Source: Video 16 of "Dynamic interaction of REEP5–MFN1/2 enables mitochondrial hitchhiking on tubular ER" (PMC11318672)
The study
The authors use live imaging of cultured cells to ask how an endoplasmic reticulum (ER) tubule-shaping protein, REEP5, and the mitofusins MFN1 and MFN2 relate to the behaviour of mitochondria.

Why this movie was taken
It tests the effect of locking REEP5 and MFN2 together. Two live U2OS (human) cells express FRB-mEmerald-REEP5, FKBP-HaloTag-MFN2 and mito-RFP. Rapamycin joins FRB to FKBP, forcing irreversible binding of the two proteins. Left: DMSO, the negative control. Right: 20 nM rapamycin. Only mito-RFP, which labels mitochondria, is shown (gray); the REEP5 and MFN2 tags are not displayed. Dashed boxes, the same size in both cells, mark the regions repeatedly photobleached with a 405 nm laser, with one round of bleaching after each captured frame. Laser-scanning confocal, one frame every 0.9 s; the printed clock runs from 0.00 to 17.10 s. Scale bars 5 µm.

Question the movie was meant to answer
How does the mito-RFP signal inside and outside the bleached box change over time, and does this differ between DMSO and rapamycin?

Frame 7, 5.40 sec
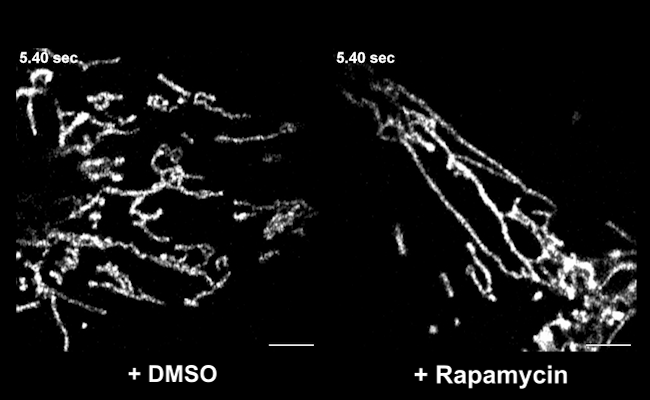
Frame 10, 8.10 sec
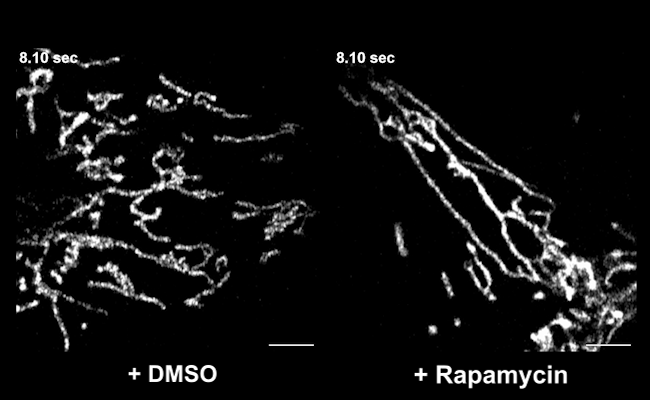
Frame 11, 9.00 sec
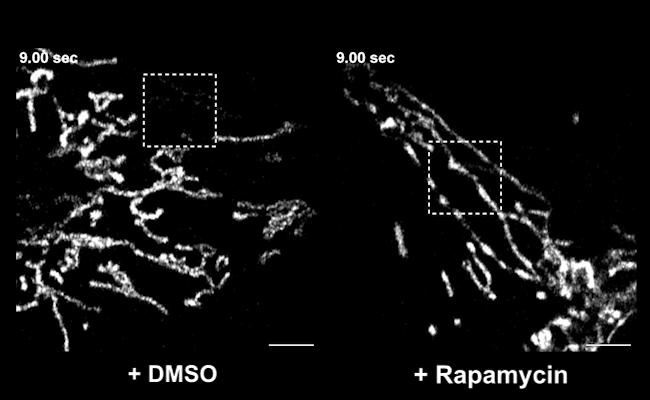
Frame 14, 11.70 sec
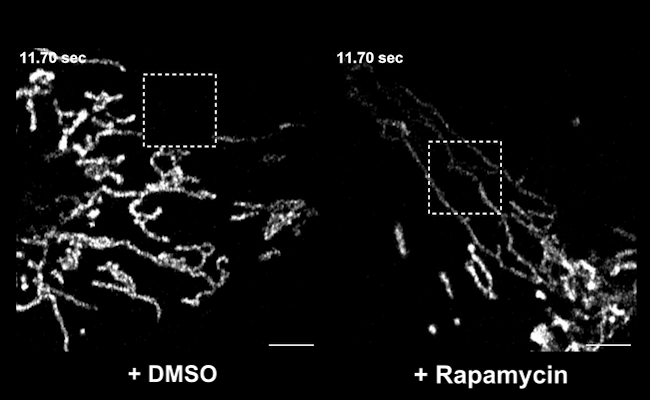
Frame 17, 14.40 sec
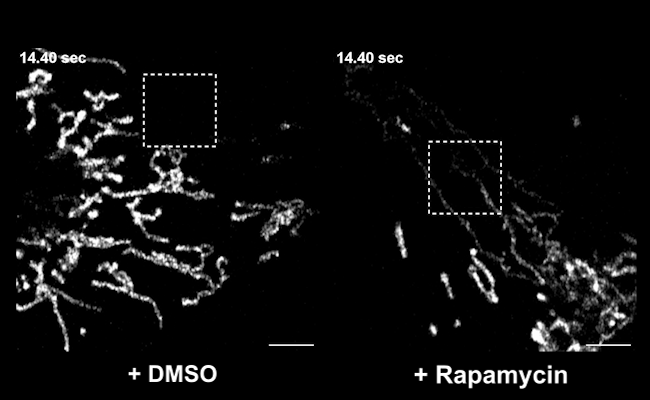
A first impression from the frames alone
One-off, tubule-selective pearling that extends beyond the box and reverses in about a second. Seen: in the first post-bleach frame one long tubule is a string of bright beads and dim spans, well outside the box toward the mass as well as inside it. It is continuous by 9.9 s. The outer tubule crosses the same box without comparable beading, and later bleaching rounds do not visibly repeat it. Established: mitochondria can pearl reversibly under laser, calcium or osmotic stress. Inference: a stress or tension signal may travel along one membrane-continuous mitochondrion, so pearling could itself report connectivity. It may happen only once because the first pulse releases tension or because less fluorophore is left to sensitise damage.

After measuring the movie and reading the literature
Laser pulse may briefly bead one long mitochondrion
In the first frame after the bleaching laser fired, one long mitochondrion in one cell was a chain of swollen beads joined by thin necks, both inside and well outside the lit box, and within about one to two seconds it was a smooth tube again.

One event in one tubule of one cell is what this movie shows. In the rapamycin cell, a thin mitochondrial tubule over 20 µm long is smooth for ten frames. In frame 11, the first after bleaching, it is a chain of seven swellings joined by necks. Intensity variation along it rises from 0.15-0.22 to 0.655, then falls to 0.344 and 0.203 in the next two frames. Four beads are 1.5-1.95 times brighter than before at the same place, and wider; necks fall to 3-33%. Bleaching can only remove signal, so matrix must have gathered in the beads. Isolated mitochondria show no drift or loss of focus.

Split by position, the beading is as strong on the tip side of the box (0.73) and on the mass side (0.61) as inside it (0.68). The first reader's observation therefore holds, with two corrections: recovery takes one to two frames, and selectivity is relative, since a side branch and spots in the mass also change. No second bead chain is visible later, but from frame 16 the tubule is too dim to be sure.

What is untested is the cause. There is no laser-free or low-dose control. The trigger rests on coincidence with the first round of a heavy dose (405 nm, 100% power, 200 iterations). The same protocol in V15 gave no clear bead chain (0 of 1), and two other long tubules in the same box did not bead. Two simple reasons for that selectivity fail: the beaded tubule has the shortest stretch in the box, and the outer tubule has similar signal per length.

The best explanation is reversible pearling, probably light-triggered. Spontaneous pearling that happened to coincide is the main rival. The nearest paper opened reports reversible pearl-necklace mitochondria caused by laser excitation of red dyes, in fibroblasts but not HeLa. A review describes pearling within seconds after calcium or force; its key primary papers could not be opened.

The idea that pearling reports connectivity is only partly supported. One unconnected neighbour did not change, which fits spread along one organelle. But it lay outside the box, frames 0.9 s apart cannot show spread, and two other tubules that exchange matrix with the box did not form bead chains. Dependence on rapamycin cannot be tested, because DMSO boxes hold no comparable tubule.

I found no mention of beading in the source paper; Fig. 4 O omits the 0.9 s time point. The practical lesson is modest: a strong bleaching pulse may briefly reshape the mitochondrion whose continuity it is meant to test.

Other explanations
1. Spontaneous or calcium-driven pearling that happened to coincide, ~18%. For: reversible pearling within seconds is reported (review); one event only; no repeat in V15. Against: none in 10 pre-bleach frames; exact coincidence with the first pulse.
2. Patchy bleaching or uneven refilling without shape change, ~3%. Against: four beads 1.5-1.95x brighter than before, wider, and as strong outside the box.
3. Focus, drift, overlay, compression or display scaling, ~2%. Against: isolated mitochondria unchanged; beads outside the overlay. Saturation limits the bead brightness values but lowers them.
4. Several divisions and re-fusions within 1-2 s, ~2%. For: one neck falls to 3% of its earlier signal, so a matrix break is possible. Against: several necks at once, same contour afterwards.
5. Scattered light or a cell-wide signal rather than spread along the tubule: not separable here. The unchanged neighbour (n=1) speaks against a cell-wide signal; changes in a side branch and the mass speak for something wider than one tubule.
6. Effect specific to rapamycin/REEP5-MFN2: cannot tell; DMSO boxes contain no comparable long tubule.

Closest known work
Nearest, opened (passages): PMC11853634, 'The Curse of the Red Pearl'. Same: laser excitation plus a red mitochondrial fluorophore gives alternating swellings and necks that reverse when light stops; membranes intact by electron tomography. Differs: dyes rather than a fluorescent protein, whole-field 561 nm imaging light, fibroblasts with restricted fission; HeLa did not pearl even after extensive exposure, which speaks against a general rule.
Opened (passages): PMC13627768, review: rapid reversible pearling as a Rayleigh-Plateau-like instability, triggered by calcium within seconds or by mechanical force.
Landoni et al. 2026 and Sturm et al. 2025, cited there, were not found and not opened, so local laser induction may already be in print.
What is left as new: one instance in U2OS with a matrix fluorescent protein, local 405 nm light, and equal beading outside the lit box.

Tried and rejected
Free path tracing jumped to box lines and other tubules; replaced by inpainting and constrained ridge tracing. The whole-field dip detector is too strict to mark every neck and fires on noise in V15 rapamycin; supporting evidence only. CV from frame 16 on is noise-dominated and not read as renewed beading. The transient-ratio statistic in a check is inflated in neighbouring frames by frame 11 itself and was used only within frame 11. Dose in the box and thinness were tested as explanations of selectivity and do not fit. V3 was opened and is not comparable.

